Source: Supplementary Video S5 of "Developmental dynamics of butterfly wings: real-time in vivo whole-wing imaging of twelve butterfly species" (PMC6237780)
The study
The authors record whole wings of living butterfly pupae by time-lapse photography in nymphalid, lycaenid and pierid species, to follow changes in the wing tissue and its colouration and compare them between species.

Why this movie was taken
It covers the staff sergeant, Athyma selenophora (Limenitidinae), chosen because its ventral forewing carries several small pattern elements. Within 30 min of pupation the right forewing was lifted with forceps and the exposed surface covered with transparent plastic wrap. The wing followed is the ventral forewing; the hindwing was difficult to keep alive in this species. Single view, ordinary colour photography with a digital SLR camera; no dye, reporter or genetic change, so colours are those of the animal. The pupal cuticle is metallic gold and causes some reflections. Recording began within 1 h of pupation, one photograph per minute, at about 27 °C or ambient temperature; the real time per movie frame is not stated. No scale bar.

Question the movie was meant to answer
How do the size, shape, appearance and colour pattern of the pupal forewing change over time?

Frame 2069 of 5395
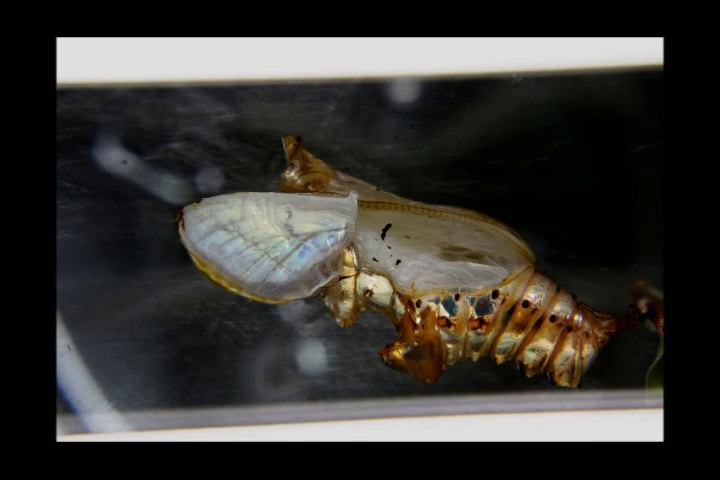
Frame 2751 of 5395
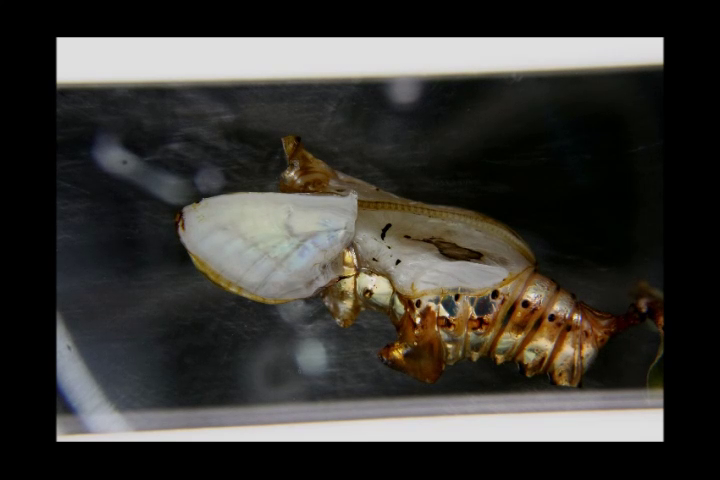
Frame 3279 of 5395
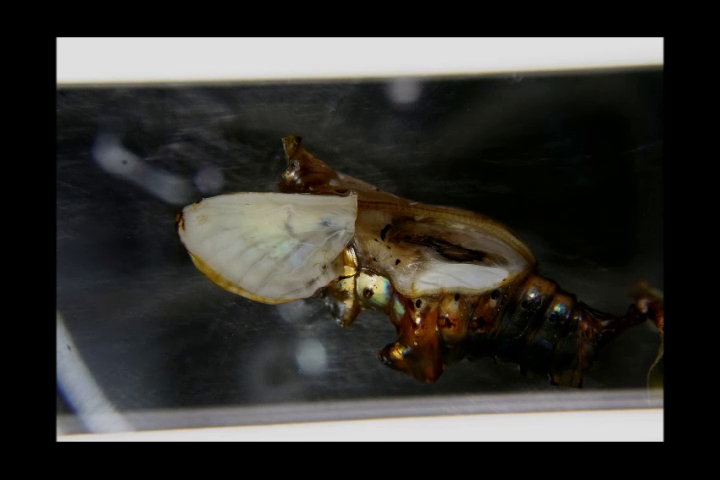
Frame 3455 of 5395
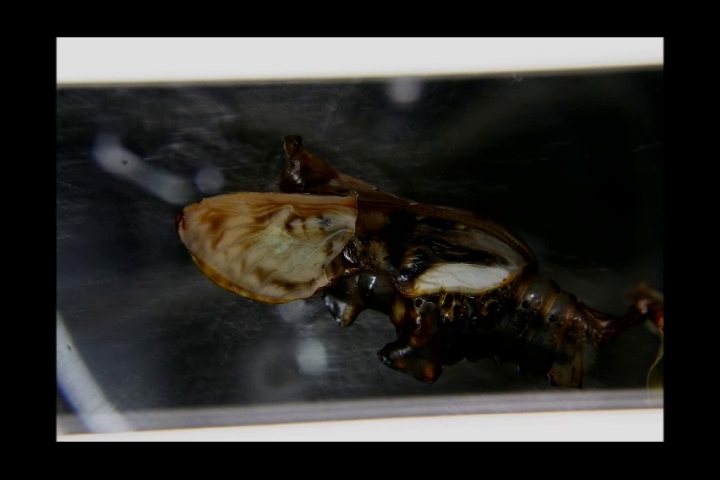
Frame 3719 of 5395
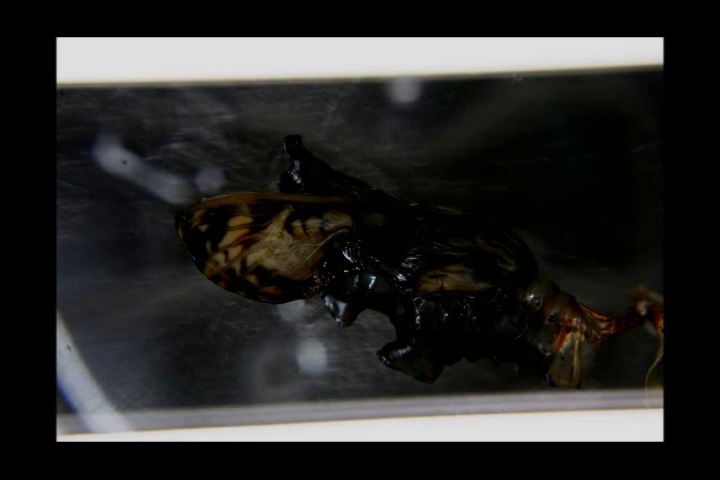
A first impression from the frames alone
A colour-shifting front of gold loss appears to run from rear to front. Seen: the abdomen is still bright gold at 3081, shows separate blue, green and reddish patches at 3235, and is mostly dark at 3279. At 3279 the thorax is still gold but iridescent on its abdominal side; by 3389 its metallic look is gone. Established: swelling, thinning or index change in a multilayer shifts the reflected colour, which masking by dark pigment alone would not do. Inference: each region detunes before it fails, as part of a propagating process such as moulting-fluid arrival or apolysis, drying, or loss of fluid behind the cuticle. The colour gradient within one thoracic segment suggests a moving boundary rather than segments switching independently.

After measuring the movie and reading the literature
Gold chrysalis turns green, blue, then goes dull
Just before the wing pattern appears, the mirror-like gold of this one butterfly pupa fails over several hours, abdomen before thorax, and on one thoracic plate a narrow green-then-blue edge sweeps forward across the gold and leaves dull, see-through shell.

What cannot be settled comes first: one operated Athyma pupa was filmed, without spectra or sections, so the cause of the gold loss is untested and its direction rests on one animal.

Many chrysalises look like polished gold. As established knowledge, this comes from interference in thin layers of the pupal shell. Here that gold is seen failing. Lighting and background are stable, and the abdomen moves less than one pixel until about frame 3268. Taking about 3 minutes per frame from Fig 5b, gold is lost over the ventral abdomen from about frame 3187 to 3250, then over the thorax from about 3286 to 3304, some six hours in all.

The abdomen is not one wave. Lateral patches of middle segments go before those behind them, and in 5 of 6 plates the rims and dim parts go first, which curvature could explain. The sixth, the thoracic plate, shows a true travelling edge: half-loss time follows position with rho -0.95 and R2 0.89, and the kymograph shows a thin green-then-blue border moving forward over about three hours.

The colour order is common but not universal. Red-before-green loss predominates in 9 of 17 body groups and in 3 of 4 thoracic columns; lateral A4-A6 show the reverse as orange tissue becomes visible. Two of two dark mirror windows brighten as they fail, so the mirror becomes transparent instead of being painted over. In Ideopsis similis one silver head spot passes through cyan and blue over an already dark eye. In Danaus genutia a silver bar turns cyan and lilac, then brown, but three gold spots show no clear order. D. chrysippus was not resolved. So the colour sequence appears in two further pupae and the front in none.

A toy calculation argues against swelling (redder) and pure contrast loss (no hue change). It favours removal of the thickest, innermost layers, which leaves blue almost constant, as in four thoracic columns and the Ideopsis head spot. But 18% of thorax-front pixels and some Ideopsis patches gain blue, as whole-stack thinning would predict. Digestion by moulting fluid is therefore my leading inference at 45%, with thinning by fluid loss at 35%.

The paper treats the gold as a source of reflections and does not mention its loss in the passages read or in Figs 5 and 7 or the supplement. The nearest paper opened, on leaf beetles, covers mirror formation, not loss. Older work on golden pupae was unreachable and may describe this. I rate the observation sound and the mechanism open. Useful tests: spectra, electron microscopy on both sides of the thoracic edge, rewetting, and undisturbed pupae.

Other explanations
1. Whole-stack thinning by drying or fluid loss behind the cuticle. About 35%. For: correct blue direction; blue rises in some thorax-front pixels and in S11 patches. Against: the model predicts blue rising from .35 to .98, not seen in the 4 thoracic columns; thinning with simultaneous dimming would escape this test.
2. Darkening adult tissue or removal of back-light as the main cause. About 10%. For: the abdomen ends black, and the S11 wing patches turn blue just as the black wing appears. Against: windows brighten, lost thorax is brown and translucent, S11 head spot shifts over a fixed dark background.
3. Loss of index contrast or swelling. About 5%. Modelled contrast loss gives no hue shift, swelling a red shift. For: 6 of 17 groups show no excursion.
4. Movement or viewing angle. About 5% as the main cause. Curvature could explain rim-first rings in abdominal plates; it is unlikely for the thoracic edge in a stationary pupa.
5. Injury in this operated pupa: could alter timing and direction and cannot be excluded for the front (n = 1). The pupa had not emerged by 5392, but its wing finished pigmenting, and the colour sequence appears in two pupae without a visibly lifted wing.

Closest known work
Nearest opened paper besides the source: PMC5430951 (passages), development of a cuticular multilayer in a leaf beetle with spectra and layer modelling. Same: interference colour changing with cuticle structure. Different: build-up in adult elytra. Left as possibly new: the gold-green-blue loss in a pupa before emergence, and its travelling edge on one thoracic plate.
PMC6237780 (opened): source of the footage, gold loss not mentioned.
Search-result openings only, not opened: PMC9240676, reindeer eye reflector tuned by fluid volume; PMC5359605, longhorn beetle green when dry and red when humid; PMC5891080, moulting-fluid enzymes degrade the inner old cuticle.
From memory, unread and not found: Neville 1977 and Steinbrecht and colleagues 1985 on golden pupae as endocuticular multilayers, which may already describe gold loss on drying or before emergence.

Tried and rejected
Lighting, drift or splice artefact: rejected. One clean front over the whole body: rejected for the abdomen. Colour rings in abdominal plates as moving boundaries: not supported. A universal red-green-blue order: rejected (9 of 17 groups; reversed laterally). Absence of blue overshoot as proof against thinning: weakened by 18% of thorax-front pixels and by S11 patches. S11 wing patches as clean evidence: discounted because the backdrop changes. S8 gold spots: no clear hue order. S8 bar traces: red stays high and blue drops most because orange tissue lies beneath, so S8 rests on the images. S11 abdominal spot: slow fade, blue lost from about 4225 on, not before the head, against a rear-to-front rule. S6: too small. The final literature search was refused because calls had run out.

